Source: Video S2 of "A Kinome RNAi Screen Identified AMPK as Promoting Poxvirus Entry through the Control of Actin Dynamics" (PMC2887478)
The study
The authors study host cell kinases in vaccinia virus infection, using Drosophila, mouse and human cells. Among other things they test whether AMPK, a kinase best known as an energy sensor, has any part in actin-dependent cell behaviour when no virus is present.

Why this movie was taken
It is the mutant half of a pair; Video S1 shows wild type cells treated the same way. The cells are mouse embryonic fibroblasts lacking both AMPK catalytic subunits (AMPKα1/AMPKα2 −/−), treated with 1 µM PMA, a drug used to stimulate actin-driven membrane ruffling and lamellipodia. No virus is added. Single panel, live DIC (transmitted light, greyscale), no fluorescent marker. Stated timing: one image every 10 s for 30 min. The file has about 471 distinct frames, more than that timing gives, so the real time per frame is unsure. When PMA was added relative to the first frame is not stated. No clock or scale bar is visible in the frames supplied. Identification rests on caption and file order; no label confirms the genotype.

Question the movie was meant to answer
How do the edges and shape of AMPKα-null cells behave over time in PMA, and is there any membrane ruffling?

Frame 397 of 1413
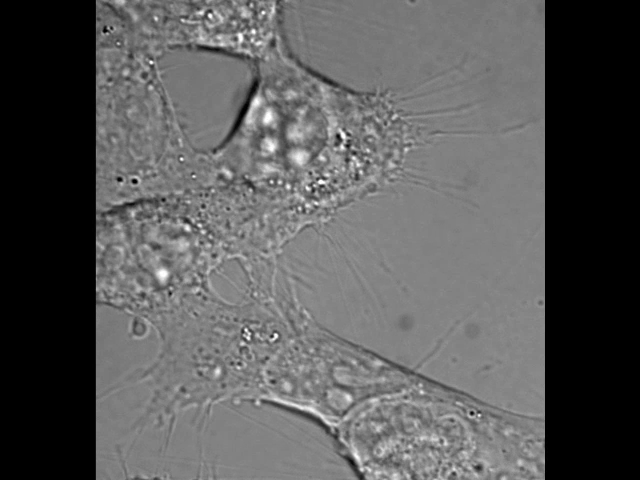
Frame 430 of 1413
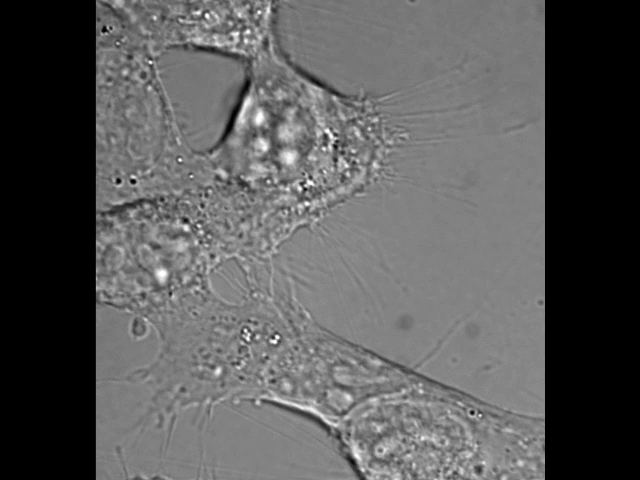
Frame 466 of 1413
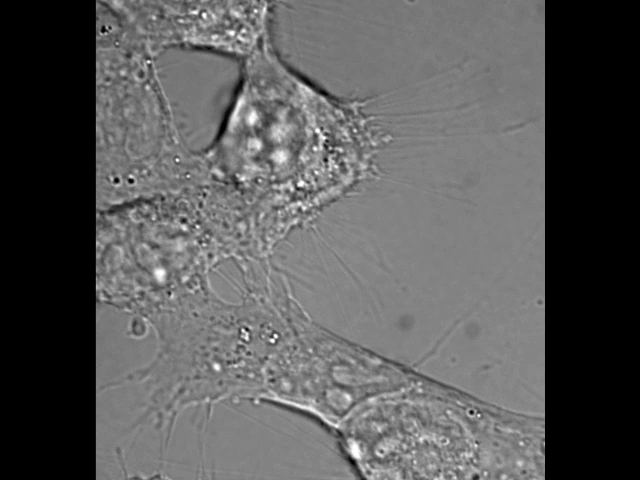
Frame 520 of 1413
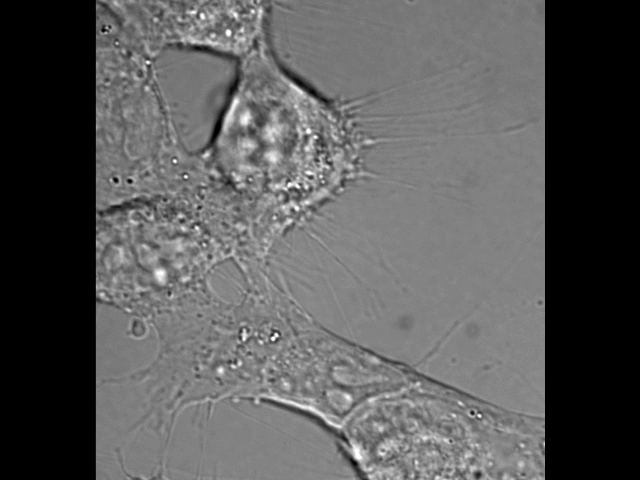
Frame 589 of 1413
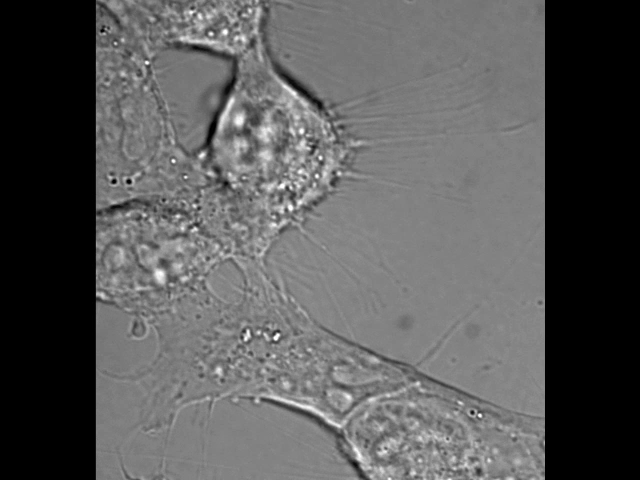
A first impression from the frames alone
A rounded, out-of-focus body appears on the gap side of the central cell during its surge and stays to the end. Seen: no such body lies beside this edge at frames 323-367. A faint shadow is present from about frames 397-403. By frames 520-605 it is a blurred round body with a bright centre and dark border, and it keeps its place beside the edge as the edge moves, through frame 1411. The notes do not mention it. Inference: it probably sits above the focal plane and belongs to the cell, as a large dorsal or lateral bleb or a raised membrane lobe. It would be very long-lived for a cycling bleb. It also bears on the main question, because raised membrane outside the focal plane could hide dorsal folding that a single-plane DIC movie would score as 'no ruffling'.

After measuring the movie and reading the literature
A blurred body rides beside a contracting cell
As one mutant cell pulls itself in and grows taller, one small blurred body stays beside its edge to the end of the movie; it moves with the cell, but a single focal plane cannot tell whether it is a stuck particle, a vesicle, a bleb or an optical effect.

The deciding tests cannot be run: there is no z-stack, no membrane marker and no wild-type cell that contracts the same way. What follows concerns one body beside one cell in one of two movies.

One mouse fibroblast lacking AMPK contracts strongly and becomes a tall spindle. Beside its gap-facing edge there is a blurred body with a bright centre and dark ring, trackable in every kept frame from 430 to the end. It moves with the cell: 0.95 correlation with the edge, 0.81 after slow trends are removed. It is not rigidly fixed, for its distance from the edge ranges from 12.1 to 21.8 px, and it sometimes shifts more than the edge does.

It is mostly local. A ring detector scored it highest among the edges tested in 7 of 7 sampled frames. The neighbour's edge across the gap still reached 27.2, above the body's lowest score, and two lower-cell edges could not be scored. An optical effect of the thick, concave side is therefore not excluded (0.2).

The onset needs correcting. A local shadow on the same arc begins by about frame 215, well before the surge, in frames the first reader called empty. It deepens near frames 388-412. No splice or stage jump coincides with this.

My best reading (0.45) is a refractile object carried with the cell out of focus, such as debris, a shed vesicle or a static blister. A free particle in Video S1 makes the same pattern. That it was present earlier, and that it lies above the plane, are inferences. A persistent bleb or membrane lobe remains possible (0.3). Published blebs retract in one to two minutes (PMC4632591), and this body lasts about 21 or 55 min depending on the clock. But a bleb on the lower cell of this movie lasts about 3 or 8 min, so the lifetime argument is only moderate.

The suggestion that this hides ruffling is not supported. The body is smooth and slow, without travelling folds, whereas Video S1 ruffles show as bright moving folds. Single-plane imaging could still miss dorsal folds in general.

I found no mention of the body in the source passages, Text S1, or Figures 6, 7, S13 and S14. Nor did searches find it in AMPK-null cells. It is a minor, unidentified feature. A z-stack with a membrane marker would settle it.

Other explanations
1. Persistent bleb or lateral membrane lobe (0.3). For: moves with a contracting cell; shadow deepens during the surge; drift from the edge could be a changing lobe. Against: blebs expand in about 10-30 s and retract in 1-2 min (PMC4632591), whereas this lasts about 327 kept frames (430-1411), about 21 min if the movie spans 30 min or 55 min at 10 s per frame. One in-focus bleb on the lower cell has a thin rim and clear interior and comes and goes within about 46 kept frames; that is itself about 3 or 8 min, longer than the cited range, so the lifetime argument is softer than it looks.
2. Halo or lensing by the thick, concave cell side (0.2, raised after). For: precursor sits by the concave corner; diffuse shading elsewhere in the gap; ring scores up to 27.2 at the neighbour's edge. Against: a compact ringed spot; the right edge of the same cell scored only 7.5-13.4 and shows none by eye.
3. Out-of-plane dorsal ruffle (0.04). Against: smooth, round, no travelling fold; S1 ruffles appear as bright moving folds.
4. Fixed optical dust or freely drifting particle (0.01). Against: co-movement throughout.

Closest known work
Nearest opened: PMC4632591 (passages). Same: round protrusions on a cell surface. Different: bleb expansion 10-30 s and retraction 1-2 min, against about 327 kept frames here, and here no membrane identity. PMC5454083 (passages): PMA induces relatively few blebs in gonadotropes; its 90 min is a blebbing period, not one bleb's lifetime. PMC12540046 (passages): blebbisomes, shed vesicles about 10 um on average, motile, untethered and themselves blebbing; a shed vesicle is a candidate here but this body shows no blebbing of its own. Not opened, abstracts only: PMC13364714 (stable leader blebs in confined melanoma cells), PMC10778383 (HT1080 blebbing), PMC5532237 (Dictyostelium blebs from concave regions). No hit in checks described this in AMPK-null MEFs. What is left as new: only one long-lasting unidentified body in one cell.

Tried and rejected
Sharp onset at 397: rejected, local precursor from about frame 215. Fixed dust: rejected. Splice at onset: rejected, only at frame 58. Constant distance to the edge, as in my first draft: dropped, it ranges 12.1-21.8 px. Uniqueness by ring detector: only partly upheld. Blob search for free particles in the main movie picked intracellular vesicles, unusable. First automatic search for the body jumped to other bright spots in some frames and was replaced. Nuclear spot tracking unstable after about frame 900, not relied on.

